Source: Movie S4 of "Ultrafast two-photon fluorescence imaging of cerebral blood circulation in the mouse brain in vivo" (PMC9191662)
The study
The authors add an ultrafast line-scanning module (FACED) to a two-photon microscope and use it to film blood moving through vessels in the cortex of living mice, with 2D frames acquired at 1,000 per second.

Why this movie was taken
It is one of the full-frame recordings of capillaries, here 20 µm below the dura. The mouse is wild type (C57BL/6J), with a cranial window over left V1, head-fixed and, as far as stated, awake. A dextran-conjugated dye (FITC or Rhodamine B; which one is not stated for this movie) injected into the blood labels the plasma, so plasma is bright. Red blood cells are unlabelled and appear as dark objects in it. Single greyscale panel; field of view given as 50 × 100 µm, no scale bar seen. The printed clock runs from 0.000 to 4.992 s; distinct images in this file are about 12 ms apart if evenly spaced. Any red arrowheads are marks added by the authors.

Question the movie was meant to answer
How do blood cells move through each capillary segment over these five seconds?

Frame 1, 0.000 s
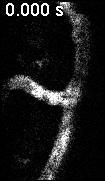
Three capillary segments meet at a junction in the superficial cortex, just beneath the dura, each an endothelial tube that carries blood past neurons and glia close enough for oxygen and glucose to diffuse out. Going by the stated field, the lumens are roughly 5–7 µm wide, close to the size of a mouse red cell. In vessels this narrow, red cells generally deform and travel in single file separated by plasma, and at a fork they are shared between branches according to flow, cell spacing and geometry, often unevenly and variably. The dextran marks plasma, so each passing red cell should displace dye and darken the lumen; the recording will test how fast, how regularly and in which direction cells travel in each segment.

At this instant all three lumens contain labelled plasma. The side branch holds the densest plasma signal near the junction, with small dark notches that may be red cell edges. The lower segment is dimmer beside the junction and brighter farther along, probably a cell-occupied stretch followed by a plasma gap. The upper limb is dim and grainy throughout, which could mean closely packed red cells or a vessel lying slightly out of focus. A single frame cannot reveal flow direction, or even whether blood is moving.

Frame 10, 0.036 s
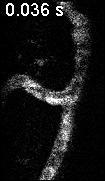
Blood is moving: over 36 ms the dye pattern rearranges in all three capillaries, as red cells and plasma gaps replace each other. In the lower segment the plasma gap's leading edge shifts steadily toward the junction, about 9 µm in all, replacing the dimmer stretch that probably held cells. If the same gap is being followed, blood approaches the fork here at roughly 0.25 mm/s, slow but plausible for a cortical capillary; aliasing between images could still mislead.

In the side branch, the dense plasma gives way to an elongated dark core edged by dye, continuous around the bend with the upper limb. This probably represents one or more deformed red cells inside a thin plasma sleeve, with more plasma along the outer wall. The core suggests that cells pass between these two segments, but it does not settle the direction. The upper limb now shows faint bands, favouring passing cells over defocus alone.

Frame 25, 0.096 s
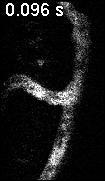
The lower capillary keeps delivering blood to the junction at a nearly steady rate. The dim, probably cell-rich stretch that trailed the first plasma gap has moved up beside the fork, and the next plasma gap has advanced about 15–18 µm behind it in 60 ms. That is about 0.25–0.3 mm/s, matching the earlier estimate, and the small continuous steps make aliasing less likely.

The upper limb feeds the junction as well. A faint plasma-rich stretch that lay far along this limb at 0.036 s moves in ordered steps toward the fork and nearly reaches it by 0.096 s, at roughly 0.55 mm/s, so this limb runs about twice as fast as the lower capillary.

The side branch therefore carries blood away, making this a merging point. The elongated dark core has broken up, and late in the interval a dense plasma plug forms beside the junction and appears to shift roughly 8 µm down the branch in about 12 ms, while plasma fills the fork behind it. If it is the same plug, it moves near 0.7 mm/s, faster than either inflow, as expected where two streams join one lumen of similar width.

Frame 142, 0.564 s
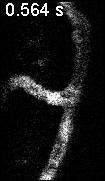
All three capillaries keep perfusing, and none shows a stall. The lower segment repeatedly alternates between plasma gaps and cell-filled stretches. Its speed stays near 0.3 mm/s, so its visible length is replaced in roughly 150 ms and these are several successive groups of cells. Near 0.49 s a narrow dark band crosses the segment's mouth, probably a red cell squeezing into the fork with plasma behind it.

The upper limb carries blood toward the fork at about 0.6 mm/s. It stays dim, but longer dark, probably cell-rich stretches can be followed down it to the junction, while single closely spaced cells move nearly one spacing between images and so look scrambled. A roughly 5 µm ring there at 0.564 s may be a single red cell outlined by plasma.

Where the side branch begins, dense plasma repeatedly lies along the outer wall beside the lower mouth, while a dimmer core continues from the upper limb. This fits two merging streams: at capillary scale flow is laminar, so plasma from below could stay against its own wall beside cell-rich blood from above. The branch as a whole drains at roughly 0.75–0.8 mm/s.

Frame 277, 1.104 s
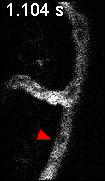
Flow in the lower capillary comes to a halt at the end of this interval. Red cells and plasma move toward the fork at a steady 0.3 mm/s from 0.564 to about 1.06 s, then slow over some 30 ms and are nearly stationary by 1.104 s. The changing patterns before that, from nearly filled with plasma at 0.660 s to dim beside the fork at 0.828 s, are successive cell groups passing at constant speed. The authors' arrowhead, which marks the onset of a flow reversal, appears at 1.104 s.

The other two segments do not stop. The upper limb continues to bring blood to the fork at about 0.6 mm/s and the side branch drains at about 0.8 mm/s, so the halt belongs to the lower feeder and not to the junction as a whole.

In the side branch, plasma still often follows the outer wall, with a darker streak along the inner wall at 1.104 s, supporting side-by-side streams. At 1.020 s, however, plasma also reaches the inner corner, so the layering varies as cells arrive.

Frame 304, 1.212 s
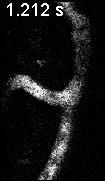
Blood in the lower capillary reverses for about 35 ms, then resumes. From 1.104 to 1.140 s its dim bands, probably red cells, slip back about 3–4 µm from the fork, at no more than 0.1 mm/s; they turn at about 1.14 s and are moving forward again at nearly 0.3 mm/s by 1.188 s. Bands along the segment shift back together while the walls stay still, so this is blood moving and not tissue. The arrowhead stays fixed at one spot through this slip and disappears once forward flow is restored.

The side branch keeps draining throughout, at about 0.75 mm/s. Three times a dense plasma plug forms at its entrance (1.104, 1.140 and 1.188 s), and 12–24 ms later plasma is densest farther down the branch, with a dimmer, probably cell-occupied stretch behind it.

The upper limb sustains this outflow, running toward the fork at about 0.6 mm/s. At 1.116, 1.176 and 1.212 s plasma spreads through the fork and the upper limb's base, and a faint band in the limb moves toward the fork between 1.164 and 1.188 s. While the lower feeder is reversed, essentially all the blood leaving must come from the upper limb.

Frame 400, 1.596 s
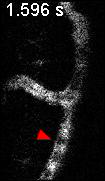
Red cells in the lower capillary pass one by one and then come to a stop. They travel toward the fork at about 0.24 mm/s until roughly 1.56 s, slow over the next two images, and stand almost still by 1.584–1.596 s. At that moment three plasma beads about 10 µm apart are separated by narrow dim bands, probably single cells. That spacing came after a longer, dimmer, probably cell-rich stretch at 1.464 s, so cell spacing varied while speed was steady. The authors' arrowhead reappears at 1.596 s, marking the onset of another reversal; the dim band beside its tip is a good single-cell candidate.

The upper limb supplies the fork throughout, at about 0.6 mm/s. Plasma fills the junction at 1.404 and 1.536 s and lies beside the lower mouth at 1.596 s, when the upper limb's base is dim. These changes reflect whether plasma or cells happen to be arriving from each feeder. The side branch carries dark cores between plasma margins at these two earlier times, probably deformed cells.

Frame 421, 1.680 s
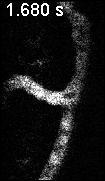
Red cells in the lower capillary reverse a second time, then resume. From 1.596 to 1.644 s the dark band beside the arrowhead, probably one cell, and its neighbouring plasma beads all drift about 4 µm away from the fork, at up to 0.1 mm/s. The train turns at about 1.64 s and moves toward the fork at about 0.25 mm/s by 1.680 s, keeping its roughly 10 µm spacing. The walls hold still, and the whole train backs up in small ordered steps, which argues against tissue motion and against aliasing. The arrowhead disappears once forward flow has returned.

Meanwhile the upper limb runs slightly faster than usual, near 0.7 mm/s, and plasma it brings fills the fork by 1.644 s. A dark, probably cell-filled core occupies the side branch's entrance at 1.608–1.620 s, before plasma replaces it, and outflow is slightly slow, near 0.7 mm/s. Cells adding resistance in the branch could have raised fork pressure and held back the weaker lower stream, but that should also have slowed the upper limb, which it did not. A brief drop in the lower feeder's own supply pressure fits better, although pressure is not measured.

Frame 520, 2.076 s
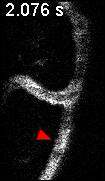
The lower capillary flows forward again and then turns back for a third time. Its blood moves toward the fork at about 0.25–0.3 mm/s from 1.680 to about 2.03 s, while the evenly spaced beads give way to more irregular traffic: two plasma-rich stretches some 18–20 µm apart at 1.740 and 2.004 s, with longer dim, probably cell-occupied stretches between them. These are different plasma stretches, because blood moving at that speed crosses the visible segment several times in between. By 2.052 s the train has almost stopped, the authors' arrowhead, which marks a reversal onset, appears at 2.064 s, and by 2.076 s a dark band, probably one cell, has already begun to retreat from the fork.

At 2.076 s one plasma band follows the inner wall from the upper limb into the side branch, another lies along the outer wall, and a thin dark streak runs between them. Since the lower feeder is now moving away from the fork, the outer band is not fresh inflow from below. One or more elongated cells from the upper limb, sleeved in plasma, is the better reading.

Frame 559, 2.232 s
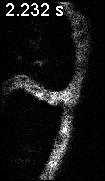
Blood in the lower capillary runs backward and then returns, the largest reversal so far. Between 2.076 and 2.136 s a narrow dark band, probably one red cell, and the plasma stretches on both sides retreat about 11 µm from the fork, at up to 0.24 mm/s, nearly the usual forward speed, while plasma fills the capillary's mouth, apparently drawn from the junction. The train turns at about 2.14 s and returns at 0.22–0.25 mm/s by 2.16–2.21 s, retracing its path before slowing again to about 0.1 mm/s at 2.232 s. The same band can be followed out and back in small steps, so coarse sampling does not explain it. The arrowhead lasts until 2.148 s.

The upper limb speeds up during the retreat, to roughly 0.8 mm/s, while the side branch keeps draining but probably slows to about 0.6 mm/s. If higher fork pressure were pushing blood back, the upper limb should slow; its acceleration suggests instead that pressure at the far end of the lower feeder fell, so the upper limb briefly supplied both the branch and the backflow. Pressure itself is not measured. Plasma fills the branch entrance during the late retreat, so packed cells there are not needed for a reversal.

From about 2.136 s a dark stretch some 10 µm long, probably tightly packed cells, travels down the upper limb and reaches the fork near 2.21 s, just before the lower stream slows again.

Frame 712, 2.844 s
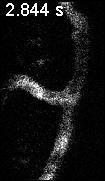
Blood in the lower capillary nearly stalls once more, then flows forward for the rest of the interval. From about 2.244 to 2.280 s a narrow dark band, probably one cell, stands still without a clear retreat, just after the dark stretch from the upper limb has entered the side branch; by 2.30 s flow is back above 0.2 mm/s. It then averages about 0.27 mm/s to 2.844 s. No arrowhead appears, consistent with a pause and not a reversal.

Red-cell loading swings widely while that speed changes little. A long plasma-rich column fills most of the segment at 2.532 s and plasma still dominates at 2.640 s. By 2.748 s much of it is dimmer, probably as more cells enter, and by 2.844 s a compact plasma gap lies midway behind a dim stretch beside the fork. The lower mouth stays relatively dim even at 2.532 s, so slight narrowing or defocus may contribute there.

The upper limb keeps feeding the fork at about 0.6 mm/s. In the side branch, plasma hugs the outer wall at 2.340 s and flanks a dark streak at 2.436 s, again fitting two laminar inflows or a sleeved cell. By 2.844 s its entrance and the upper limb's lower half are both dim, probably carrying the same cell-rich blood.

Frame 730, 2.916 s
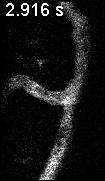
The upper limb now shows its inflow most clearly. A plasma-rich column behind a dim, probably cell-filled stretch advances stepwise down this limb from 2.868 s and reaches the fork by 2.916 s, covering about 25 µm in 48 ms, or roughly 0.5 mm/s. The small, ordered steps and the length of the column make aliasing unlikely and firmly support the merging model.

The lower capillary also keeps flowing toward the fork, at about 0.25 mm/s at first and 0.2 mm/s or slightly more by the end. Its compact plasma gap loses intensity as it approaches the mouth, with another plasma stretch following. There is no pause or reversal, even though this is the longest dim, probably cell-rich stretch yet to enter the side branch. So a heavily loaded outflow does not by itself turn the lower stream back.

While cell-rich upper-limb blood enters the side branch, plasma stays against the outer wall at its entrance from 2.868 to 2.892 s. That persistence suggests a lane supplied from below rather than one travelling plug, so such patches give unreliable outflow speeds.

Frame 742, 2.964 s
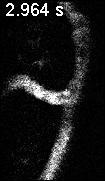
The plasma column that reached the fork from the upper limb now passes into the side branch, showing that this branch is the outflow. At 2.916 s the branch still carries a dim core between plasma margins, probably deformed cells. From 2.928 s dense plasma fills the fork and advances behind them, clearing the far bend by 2.964 s: about 20 µm in 36 ms, or roughly 0.6 mm/s. Because this front spans most of the lumen and moves in ordered steps, it gives a firmer outflow speed than the earlier wall patches.

The lower capillary still flows forward, at about 0.23 mm/s, and its mouth stays dim, so most of this plasma came from the upper limb. Inflows of about 0.55–0.6 and 0.23 mm/s roughly account for the outflow once the side branch's slightly wider lumen is allowed for, although uncertain lumen areas make this a coarse check.

By 2.964 s the upper limb's base and its side of the fork are dimmer, probably as the next cells follow.

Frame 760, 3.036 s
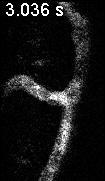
The side branch drains the fork continuously, at about 0.7–0.8 mm/s, but what it carries alternates between plasma and cells. After the large plasma column clears, a dim, probably cell-bearing gap follows at 2.976 s, then another plasma plug fills the fork at 2.988–3.000 s. Its trailing edge moves about 17 µm down the branch by 3.024 s, near 0.7 mm/s, with a dim stretch behind it that probably holds red cells. This agrees with the earlier outflow estimate. The lower mouth is still dim as this plug forms, so the upper limb probably supplies most of it.

The lower capillary keeps flowing toward the fork at roughly 0.2 mm/s: the rear of its plasma column advances steadily, followed by a dimmer, probably cell-richer stretch. By 3.036 s plasma has reached its mouth, joining a dense patch at the branch entrance, so both inflows may feed this latest plasma plug. That brightening shows the mouth's earlier dimness partly reflected its contents, not only narrowing or defocus. No reversal is visible.

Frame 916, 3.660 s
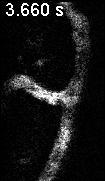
The lower capillary keeps feeding the fork with alternating plasma and probably cell-rich stretches, without a pause or reversal. Plasma occupies its far part at 3.144, 3.348 and 3.552 s, then lies nearer the fork at 3.240, 3.456 and 3.660 s. Followed image by image, blood here moves toward the fork at about 0.27 mm/s throughout, with short variations between roughly 0.2 and 0.35 mm/s. No arrowhead appears.

The upper limb stays the faster feeder, at about 0.55 mm/s, and the side branch drains at about 0.75 mm/s. In that branch, plasma again follows the outer wall beside the lower mouth from 3.144 to 3.348 s, with dimmer blood along the inner wall, fitting the two-stream model. At 3.552 s plasma instead fills the fork and the upper limb's base, so that limb probably supplies it.

At 3.660 s a dark notch indents the plasma at the corner between the lower mouth and side branch. It is probably a red cell turning out of the lower capillary, displacing dye against the outer wall, so this lane carries cells as well as plasma.

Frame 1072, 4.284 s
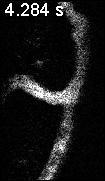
The two feeders change their shares of the flow. The upper limb slows by half, from about 0.55 to 0.25–0.3 mm/s at 3.74–3.77 s, and stays slow until about 4.12 s before recovering. Its cells, usually too fast to follow, now appear as separate narrow dark bands moving toward the fork, one of them just upstream of the plasma at 3.972 s. Over the same period the lower capillary speeds up, to nearly 0.5 mm/s at first and about 0.4 mm/s until 4.1 s, so it is briefly the faster feeder. The side branch slows only to about 0.6 mm/s. A loss of supply to the upper limb would do this: fork pressure would fall, letting the lower stream in more easily and buffering the outflow. The cause lies outside the field.

The lower capillary goes from a long plasma stretch at 3.768 s to beads about 10 µm apart at 3.972 s, probably single cells spaced by plasma. No reversal occurs and no arrowhead appears.

Both inflows send cells into the branch, and the wall they follow seems to depend on their source. At 4.080 s the outer wall beside the lower mouth is dim while a plasma streak runs along the middle, so the lower capillary's lane probably carries cells. At 4.176 s a dim core lies against the inner wall, probably cells from the upper limb, over plasma on the outer wall. Plasma fills the fork again at 4.284 s.

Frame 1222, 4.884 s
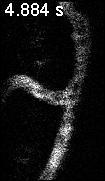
An unusually dark, long body passes from the upper limb into the side branch. It enters the limb at about 4.32 s, descends at about 0.55 mm/s, turns through the fork at 4.404–4.416 s and moves down the branch by about 4.46 s. It is roughly 10–14 µm long, excludes almost all dye from its core and leaves only thin plasma margins against the walls. A tight train of red cells or a squeezed white blood cell could look like this; plasma dye alone cannot tell them apart.

The lower capillary slows as this body occupies the branch, from about 0.3 to 0.13 mm/s near 4.44 s, without reversing, and recovers by about 4.5 s. The upper limb keeps near 0.6 mm/s. Extra resistance in the outflow may have raised fork pressure and held back the weaker feeder, but one coincidence does not prove it.

Afterwards all three segments stay perfused: the lower capillary at about 0.3 mm/s, briefly 0.4 near 4.75 s, the upper limb at about 0.65 mm/s and the side branch at about 0.8 mm/s. The lower capillary alternates between a largely dim, probably cell-rich stretch near the fork at 4.584 s and long plasma columns from 4.680 s. At 4.788 s an elongated dark core in the branch lies between plasma margins on both walls, so not every dark streak here marks a boundary between two streams.

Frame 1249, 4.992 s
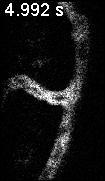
The fork ends the recording as it has mostly worked throughout: two inflows merging into the side branch, with red cells still moving. Between 4.908 and 4.992 s a plasma bead in the lower capillary moves in ordered steps toward the fork, about 18–20 µm at 0.2–0.25 mm/s, with a dimmer, probably cell-bearing band ahead of it. That continuity argues against a reversal here, and no arrowhead appears.

Plasma filling the fork and the upper limb's base at 4.908 s shifts into the side branch by 4.932 s, again matching upper-limb supply; the limb runs at about 0.65 mm/s and the branch at about 0.8 mm/s. A dark core, probably a red cell, then occupies the fork.

At 4.980 and 4.992 s a slit about 5–9 µm long lies along the branch entrance between plasma bands, fitting a red cell edge-on. At this outflow speed one cell should advance about 9–10 µm between images, yet the slit barely shifts. Since the branch as a whole does not slow, successive cells following the same path, each arriving about one spacing behind the last, probably explain this.

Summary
Three capillaries, about 5–7 µm wide, meet just beneath the dura. The upper limb and lower capillary feed the fork, and the side branch drains it. Red cells appear as dark gaps in dextran-labelled plasma. Typical speeds are about 0.6 mm/s in the upper limb, 0.28 mm/s in the lower capillary and 0.75 mm/s in the side branch, so the upper limb usually supplies roughly two thirds of the outflow.

The lower capillary is the unstable feeder. Its blood reverses three times, slipping back about 3–4 µm at 1.104–1.140 s, 4 µm at 1.596–1.644 s and 12 µm at 2.064–2.136 s, each time turning forward within about 75 ms. It also stands nearly still at 2.244–2.280 s and slows at about 4.44 s. From about 3.75 to 4.12 s the balance shifts: the upper limb drops to about 0.3 mm/s while the lower capillary rises to 0.4–0.5 mm/s. Cell loading also varies, from beads about 10 µm apart (1.596 s) to a long plasma column (2.532 s). The side branch drains throughout and no lasting stall appears.

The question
The movie answers this well for direction and speed. The upper limb always flows to the fork, the side branch always away, and the lower capillary flows to the fork except during three brief reversals. The authors' arrowheads mark the onsets of exactly these three. Cells in the lower capillary can be followed singly when widely spaced (1.596–1.680 s) or reversing (2.064–2.21 s), and those in the upper limb during its slow spell. At usual speed the upper limb's cells move nearly one spacing between images 12 ms apart, so its speed rests on longer dark or plasma stretches and on pattern matching. Cell flux and pressure remain unmeasured, and what happens upstream lies outside the field.

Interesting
1. The two feeders trade off: the lower capillary reverses while the upper limb holds steady or speeds up, and it gains speed when the upper limb slows. In the largest reversal the upper limb reached about 0.8 mm/s while the outflow probably fell to about 0.6 mm/s. A rise in fork pressure should have slowed the upper limb, so a brief fall in the lower feeder's own supply pressure is the better explanation. I am confident of the reversals, only moderately of the cause. Measured and simulated velocities differ more between the two vessels at merging than at dividing capillary forks, and in simulation uneven red-cell traffic makes velocities fluctuate (PMC6750893). Imaging upstream of both feeders, with heartbeat, breathing and locomotion recorded, would test this.

2. Cells in the outflow may sometimes hold back the weaker feeder. The lower stream slowed at about 4.44 s, as an almost dye-free body 10–14 µm long, perhaps a train of red cells or a white blood cell, passed through the branch. A dark stretch also preceded the pause at 2.25 s. But the longest cell-rich stretch (2.84–2.93 s) caused no stall, and branch darkness did not track lower speed overall. Confidence is low. Labelling white and red cells separately would test it.

3. The inflows keep partly separate lanes where the side branch begins: brightness along its outer wall follows the lower capillary's contents a few images later, while the inner wall follows the upper limb's. A few micrometres farther on, upper-limb blood dominates both walls. Confidence is fairly good on average, less so in single images, where a plasma-sleeved cell looks similar (2.076, 4.788 s). Such lanes could bias which cells enter the next daughter vessel; tracking sparsely labelled red cells through the next fork would test it.

